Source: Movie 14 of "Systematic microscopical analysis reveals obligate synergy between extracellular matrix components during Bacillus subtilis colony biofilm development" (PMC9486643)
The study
The authors film Bacillus subtilis NCIB 3610 colony biofilms growing on agar and compare wild type with mutants lacking extracellular matrix components, to learn how the matrix affects growth and movement of the biomass.

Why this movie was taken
It belongs to a series on the outer edge of the colony, begun 10.5 h after cells were spotted on MSgg agar at 30 °C. The strain lacks bslA, which encodes BslA, a hydrophobin-like protein that coats the colony. About 20% of founding cells constitutively express GFP (shown in grey/white); the other 80% are unlabelled and dark, giving contrast. Confocal, 10x objective, one panel. The colony centre lies to the left; radially outward is to the right. One image every 10 min, clock 10h:30m to 22h:40m. Scale bar 100 µm.

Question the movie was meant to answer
How does the biomass at the colony edge behave over time when BslA is missing?

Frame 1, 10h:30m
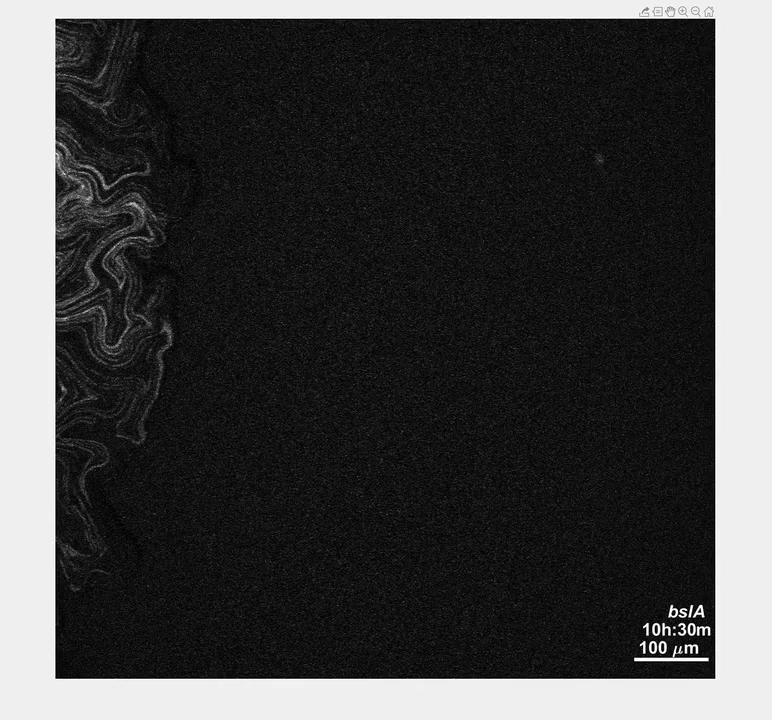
A young *Bacillus subtilis* biofilm is spreading over agar from its edge, and here it already consists of long, aligned bundles of cells thrown into tight loops and hairpins. In matrix-forming *B. subtilis*, daughter cells often stay joined end to end as chains. As these elongate against neighbours and the agar, compression probably buckles them into folds like these. GFP marks only the descendants of about a fifth of the founders, so each bright strand traces labelled kin, and the gaps between strands are probably filled by unlabelled siblings.

Normally, cells secrete exopolysaccharide and TasA fibres, which in other work bind cells together and help colonies spread, while BslA assembles into a water-repellent elastic film at the colony surface. This strain should still make the first two but cannot make BslA, so the movie tests whether edge growth and movement depend on that coat.

At 10h:30m the front is uneven, with rounded lobes separated by recesses. A faint contour just beyond the outermost labelled loops suggests that unlabelled cells form part of the leading rim. The agar ahead is essentially uncolonised; one faint isolated spot could be a stray cell cluster or debris. A single frame cannot show whether the front is advancing.

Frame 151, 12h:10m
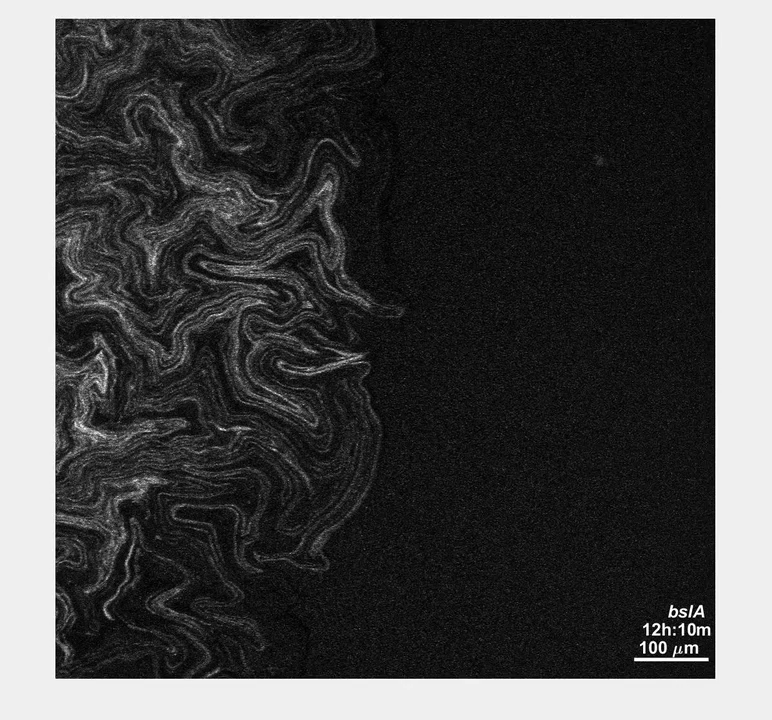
The colony edge is now expanding fast without BslA. It advances about 285 µm in 100 minutes, nearly 3 µm per minute, without an obvious pause. No single edge cell elongates that quickly, so growth across a band of cells probably hundreds of micrometres deep adds up to push the front. Osmotic swelling of secreted exopolysaccharide may help.

The folds support this pushing: individual hairpins remain recognisable as they are carried outward, so the biomass behind the rim moves too. Meanwhile they lengthen and tighten, and new kinks form, as expected if chains elongate faster than the advancing edge makes room. Some labelled bundles are drawn out into narrow tips at the front, and others bend parallel to it. Neighbouring lineages stay in coherent layers with little visible mixing, suggesting chains remain joined.

The isolated spot ahead has neither moved nor grown, favouring debris or dormant cells. BslA is therefore dispensable for this early spreading, though wild type is needed to judge its rate.

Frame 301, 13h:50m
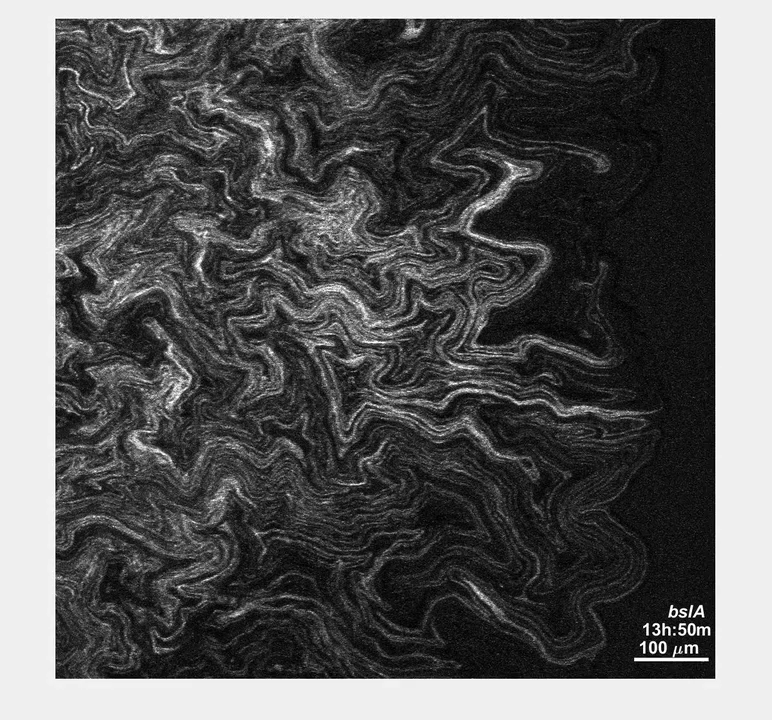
The colony edge keeps spreading without BslA, and slightly faster: it gains about 350 µm in 100 minutes, roughly 3.5 µm per minute, at a nearly steady pace. Recognisable folds a few hundred micrometres behind the rim move outward only about 115-130 µm. Speed therefore rises toward the front, supporting the earlier idea that growth, perhaps with matrix swelling, adds up across a deep band.

The chains respond differently with depth. Near the rim, a labelled hairpin is drawn into a long radial bundle; further back, smooth folds become tighter zigzags, probably because elongating chains are more confined there. Denser signal there may also mean layering, but brightness fluctuates too much to prove thickening.

A dark pocket widens between labelled bundles and the rim, most likely unlabelled descendants of a few founders that hold the front and so gain ground. The rim reaches the isolated spot with no visible delay.

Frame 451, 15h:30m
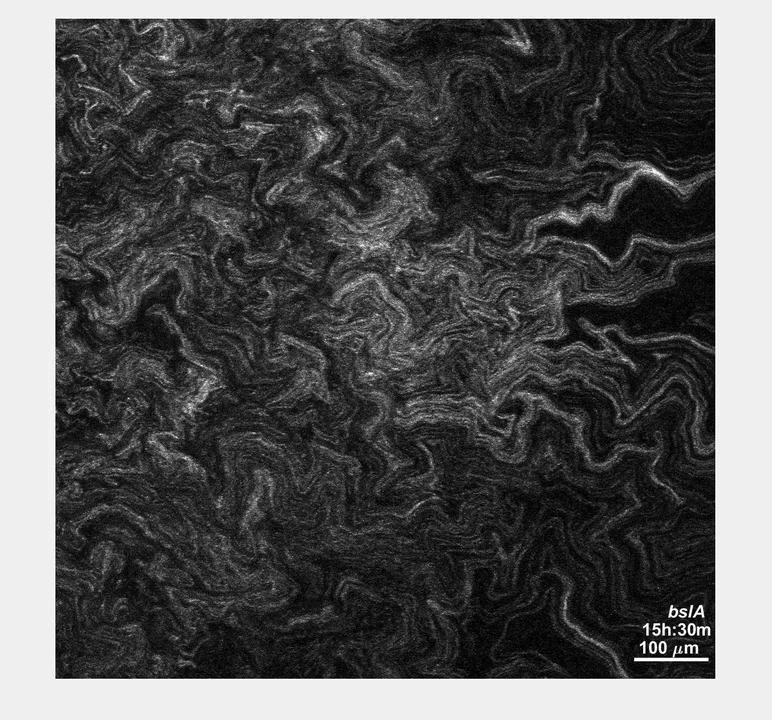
The colony keeps expanding without BslA, and its rim left the field at about 14h:20m-14h:30m, so we are watching the biomass behind the front. A labelled hairpin near the old rim travels outward at a steady 2.6 µm per minute or so. It roughly doubles its distance from a fold behind it within about 80 minutes, as expected if this outer biomass is still growing fast. That fold slows from about 1.3 to about 0.3 µm per minute, and a dense labelled patch farther back slows from about 0.8 to about 0.2. The zone driving expansion therefore seems to travel with the front, probably because nutrients run short behind it.

Chains left behind respond by buckling: a radial bundle that was nearly straight at 13h:50m bends into deep waves, while others kink sharply. Interior strands look fainter at the end, but the signal had dropped across the whole field within the last ten minutes, so this says nothing about folds stacking in depth. Unlabelled kin are stretched into narrow radial sectors, still with clean borders, so lineages remain cohesive.

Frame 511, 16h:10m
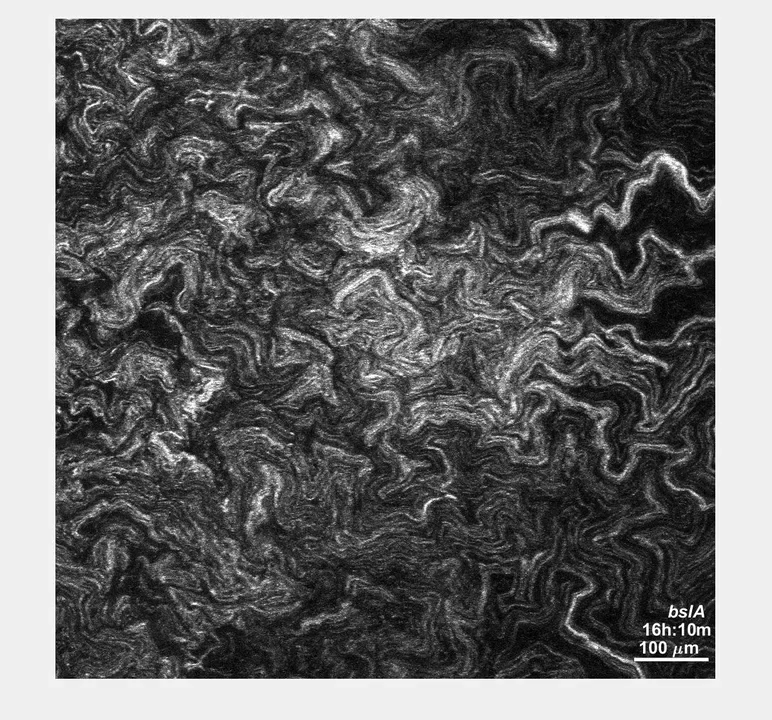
The biomass behind the departed rim is moving outward more slowly and taking up growth by folding. Labelled folds nearest the front moved about 20-45 µm in 40 minutes, or 0.5-1.1 µm per minute, while those a few hundred micrometres deeper shifted only several micrometres. These are not the same features measured earlier, but the pattern fits an expansion zone that has travelled on with the rim.

One labelled bundle beside an unlabelled sector shows the folding well: a notch and its neighbouring crest stay about 60 µm apart radially, yet the fold deepens by about a third, from roughly 70 to 95 µm. Chains there have probably kept elongating without enough radial room, although bundle slid in from adjacent folds could contribute. Elsewhere, gentle bends sharpen into kinks. Lineage borders stay clean, so buckling deforms sibling groups without visibly mixing them.

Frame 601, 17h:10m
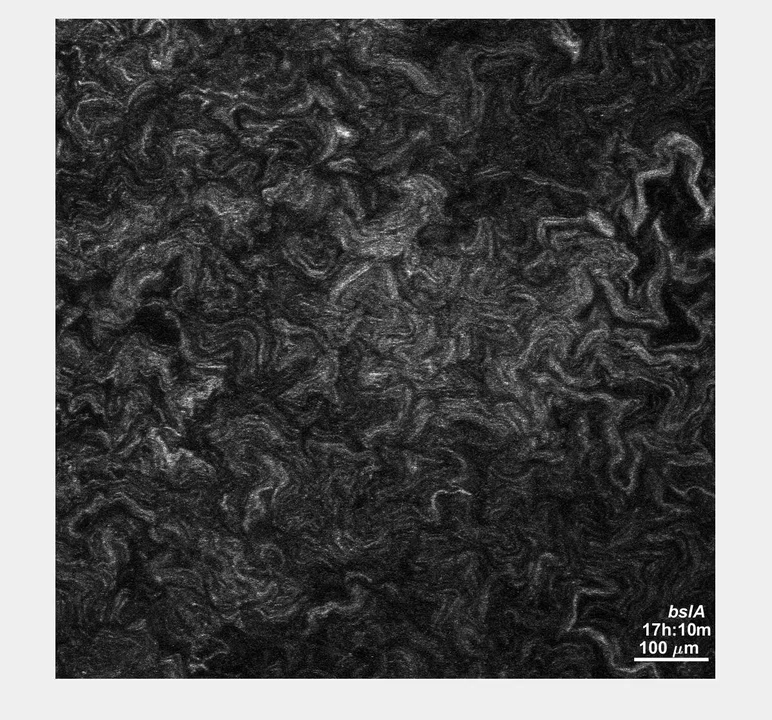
The biomass behind the departed rim still stretches radially overall, but the bundle beside the unlabelled sector is being squeezed locally, so its chains move sideways as well as outward. Across most of the field outward displacement still rises with distance from the colony interior, reaching about 20-35 µm in an hour; only in patches of the outermost 100-150 µm does it fall again. In this labelled bundle a dense patch moves outward about 30 µm, while the crest ahead moves only about 15-17 µm, so the rear is catching up. The crest and its neighbouring notch come only about a tenth closer radially, but the crest shifts sideways and the fold between them deepens from about 95 to 120 µm. Slow chain elongation, with slower biomass ahead locally, would explain this; bundle slipping in from adjacent folds could contribute.

The unlabelled kin deform too: opposing labelled folds pinch their sectors into narrow necks, yet the borders remain traceable. These cells are probably displaced along the sector or into other layers.

Deep pockets and patches barely move, consistent with the active zone having passed. GFP signal fluctuates between time points, so the dimmer tissue is not evidence of dying cells.

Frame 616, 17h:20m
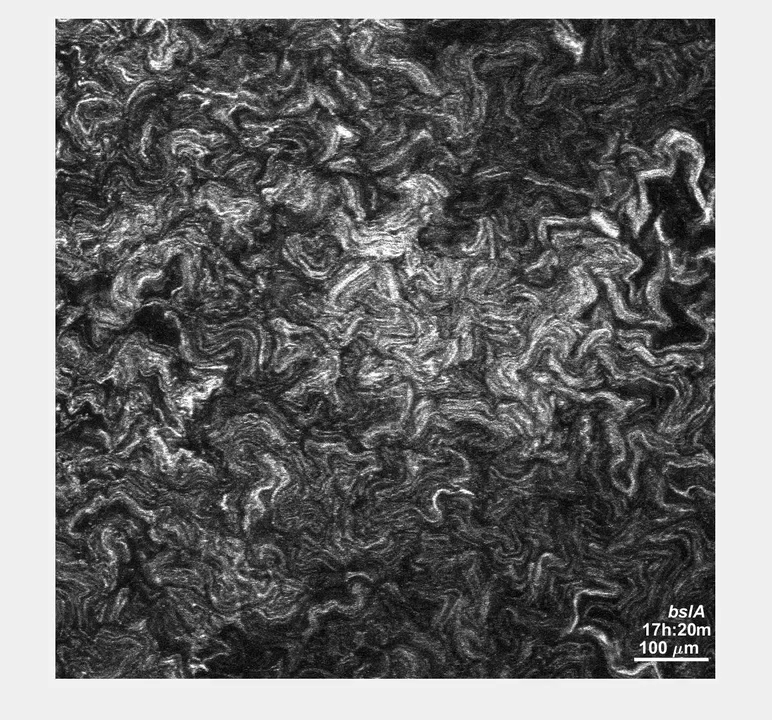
The biomass behind the departed rim changes little in these ten minutes. Its folds keep their shapes, and the deeper pocket of unlabelled kin stays essentially in place. Nearer the front, the dense labelled patch creeps outward by only about 3-5 µm. This fits the slow drift of the previous hour, with no sudden buckling or slippage.

Labelled cells look much brighter across the whole field, but constitutive GFP is unlikely to build up that much in ten minutes in cells this crowded, so better focus or detection is the likelier cause. The clearer signal resolves many fine parallel strands inside bundles that had looked diffuse. That supports the view that chains stay aligned side by side and bend together as bundles, rather than breaking into disordered single cells. The unlabelled sectors beside them remain dark with traceable borders, so labelled and unlabelled lineages still show little visible mixing without BslA.

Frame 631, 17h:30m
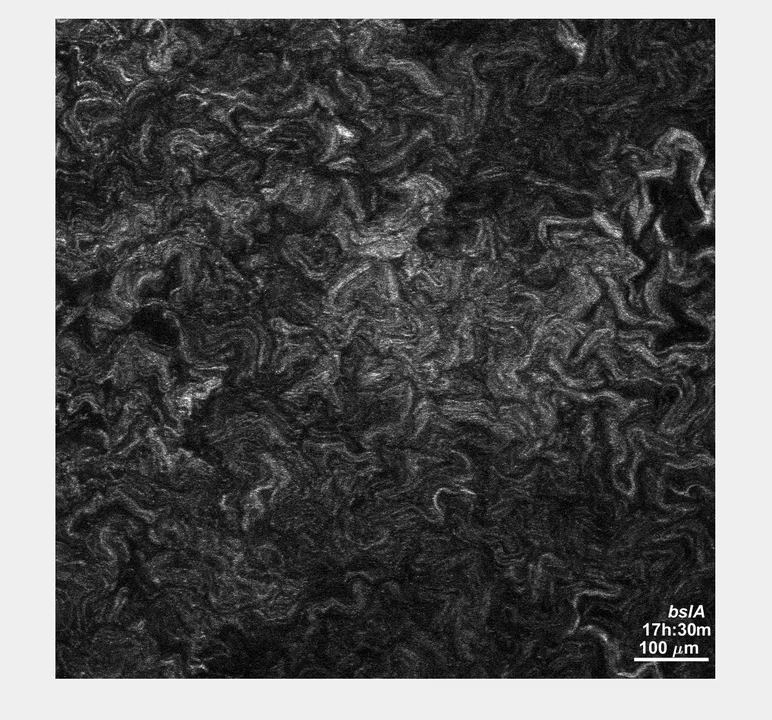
The folded biomass stays almost still over these ten minutes: the same hairpins, parallel bundles and unlabelled pockets can be matched one for one. Central folds shift by no more than a few micrometres, and the dense labelled patch nearer the front moves outward by perhaps 5 µm at most, continuing its slow drift.

The folds neither visibly spring back nor slip apart, so the chains are probably held in place by crowded neighbours and by the exopolysaccharide and TasA fibres this strain should still make. Ten minutes is too short to tell whether they remain under compression or have settled into these shapes.

GFP signal falls across the whole field, reversing the previous rise. Such a stable protein would not be lost everywhere this quickly, so the reversal strengthens the case for a focus or detection change, not altered expression or cell death. Lineage borders remain traceable, with no new mixing.

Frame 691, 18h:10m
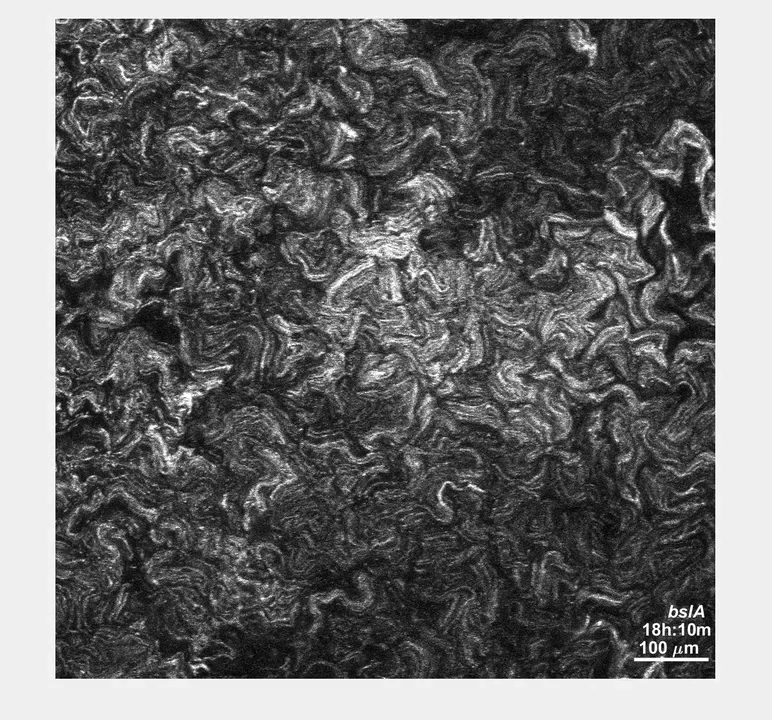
The biomass beside the unlabelled sector is still being compressed locally, which the previous ten minutes could not settle. The dense labelled patch moves outward about 15-18 µm in 40 minutes, roughly 0.4 µm per minute, while the crest ahead advances only about 7-10 µm. The patch also bends from a nearly straight bar into a curve, as expected of a bundle pushed from behind against slower neighbours. This squeeze is not general: in many other outer bundles outward displacement still increases toward the front. Folds in the middle of the field shift only a few micrometres, so deformation remains concentrated in the outer part.

Unlabelled kin between the front folds lose room: their wide pockets narrow to slits as labelled limbs close in from the sides. These cells are probably squeezed along the sector or into other layers, although labelled bundles moving into the imaged plane could look similar. Borders stay traceable, so lineages deform together without obvious mixing. GFP signal rises and falls too abruptly to indicate changing expression.

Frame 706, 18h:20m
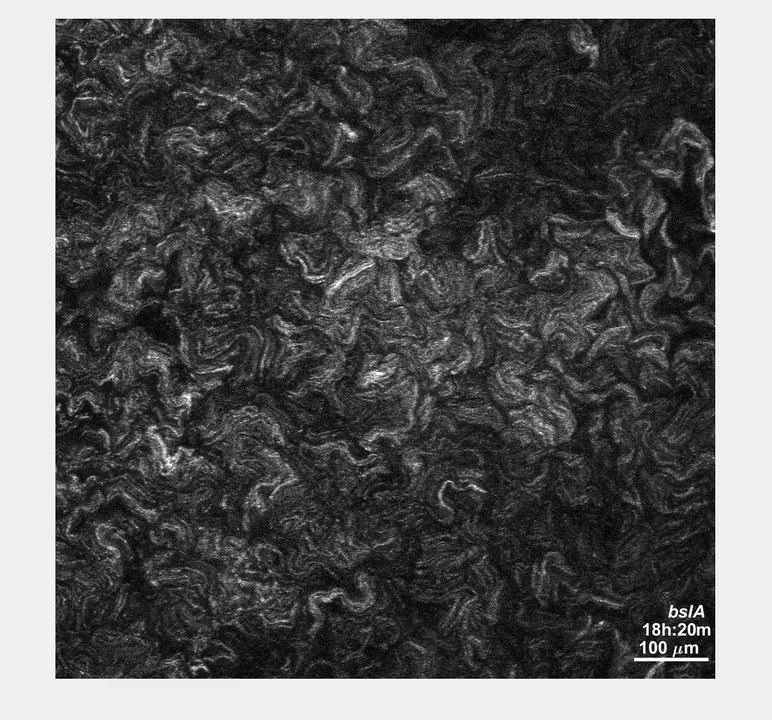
The biomass behind the departed rim barely rearranges in these ten minutes, and only the part nearest the front still creeps outward. The outer end of the dense labelled patch advances perhaps 4-5 µm, in line with its earlier 0.4 µm per minute, while the crest ahead moves only a micrometre or two. Local compression there probably continues, though these shifts are close to the measurement limit. Hairpins and bundles in the middle of the field hold their positions, as expected of chains held by crowded neighbours and matrix.

Labelled cells dim by about a third across the whole field, the brightest bundles as much as the strands around them. Constitutive GFP would not be lost this fast, and cells at different depths would not fade by the same factor, so a detection or display change is the likeliest cause. It therefore says nothing about the depth of the folds. The borders of the unlabelled sectors remain traceable, with no new mixing.

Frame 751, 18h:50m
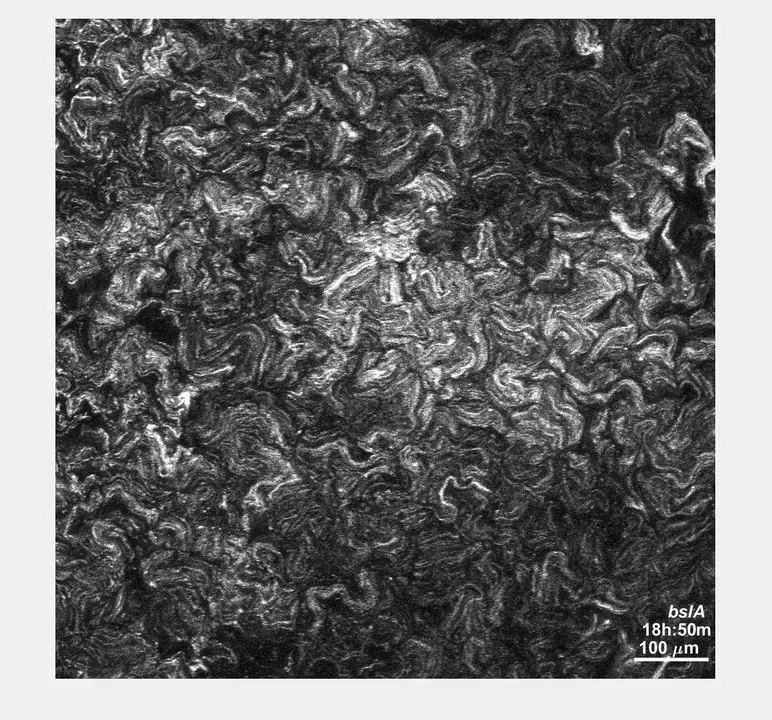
The bundle beside the unlabelled sector is still being compressed, and the slow creep reaches deeper than the last interval suggested. Over 30 minutes, the outer end of the dense labelled patch advances about 12-14 µm, still roughly 0.4 µm per minute, while its inner end moves about half as far. A rounded folded lobe nearly 200 µm behind the field's outer margin creeps outward by about 10-15 µm, yet bundles in the middle of the field stay almost fixed.

Chains in the moving belt still yield by bending: a bundle beside that lobe rounds into a deeper S. Farther forward, the crest shifts sideways with little radial advance, and its limbs pinch the unlabelled sector to a narrower neck. Its cells are probably pushed along the sector or out of the imaged plane. Residual growth behind and local resistance ahead would explain both. GFP signal rises, falls and rises again without matching changes in structure, so it does not report gene expression here.

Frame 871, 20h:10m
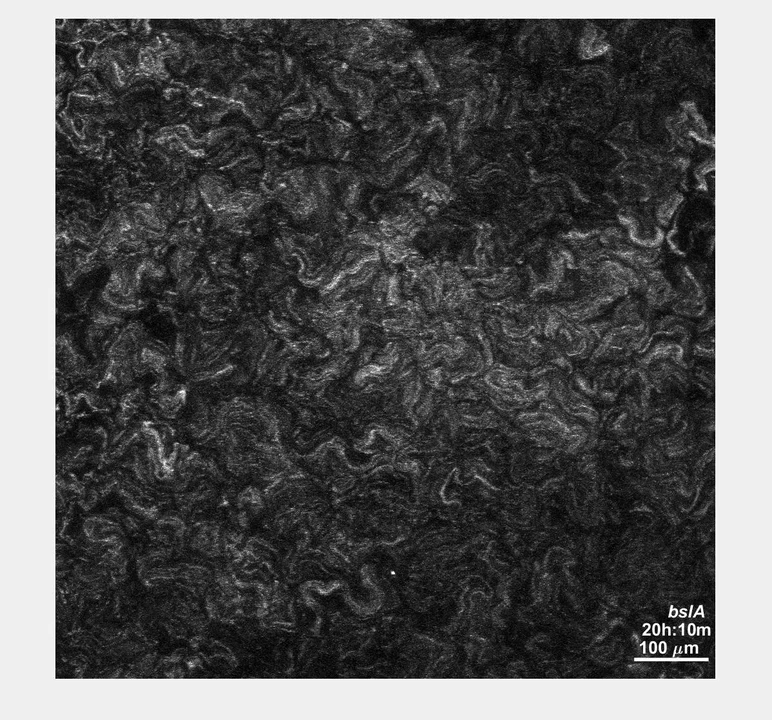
The biomass behind the departed rim is settling, but its outer part still creeps outward, only a little more slowly than before. Over 80 minutes the outer end of the dense labelled patch advances about 20-25 µm, or 0.3 µm per minute, down from 0.4, and its inner part about 15 µm. The rounded lobe farther back moves just as far, about 20-28 µm, while the fan-shaped and bar-like bundles mid-field hardly shift. Chains are probably elongating more slowly as nutrients run short, although resistance from crowded biomass ahead could also slow them.

The patch keeps deforming: it curls into a deeper U whose outer limb now meets the thin labelled strand inside the unlabelled sector. The remaining unlabelled kin occupy a rounder pocket beyond a narrow neck, so continued squeezing redistributes them rather than simply closing their space. Folds neither spring open nor mix visibly, suggesting that crowding and the remaining matrix hold them without BslA. The dimming at the end follows repeated brightness swings, so it is not evidence of GFP loss or death.

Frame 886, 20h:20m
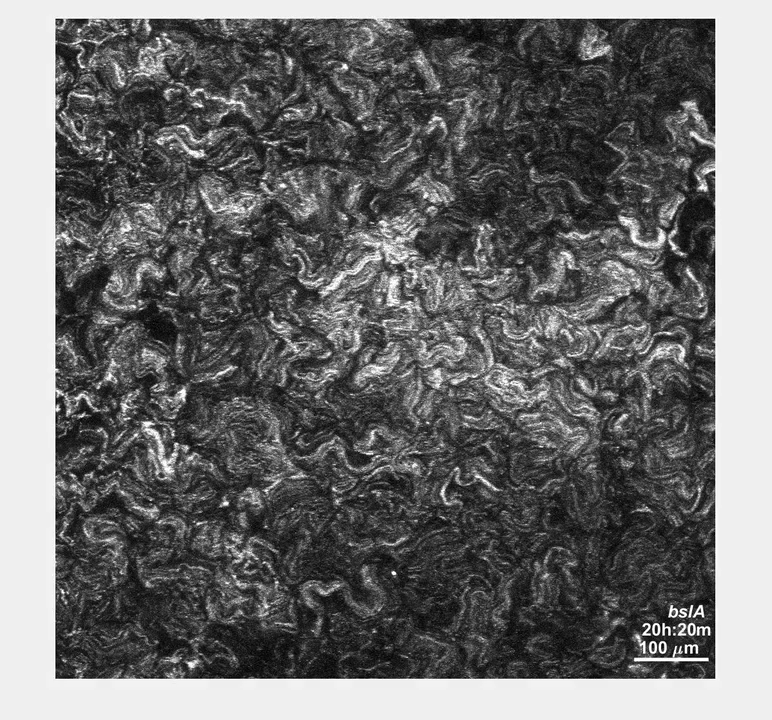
The biomass behind the departed rim stays essentially locked in place over these ten minutes. The curled labelled patch near the front, the unlabelled pocket beyond its narrow neck and the fan-shaped and bar-like bundles mid-field all match one for one, with shifts of no more than about 2-3 µm. That fits the slow creep of the previous 80 minutes, but the interval is too short to tell whether growth there has stopped.

Labelled cells look brighter everywhere while their folds stay the same, which supports the earlier view that the dimming at 20h:10m was not GFP loss or death; focus or detection probably recovered. The clearer signal shows fine strands still running side by side through the bends, even in the tightest hairpins. Hours of folding have therefore not visibly broken the bundles into disordered cells, probably because chaining, crowding and the remaining matrix hold kin together without BslA. Borders with unlabelled lineages remain traceable.

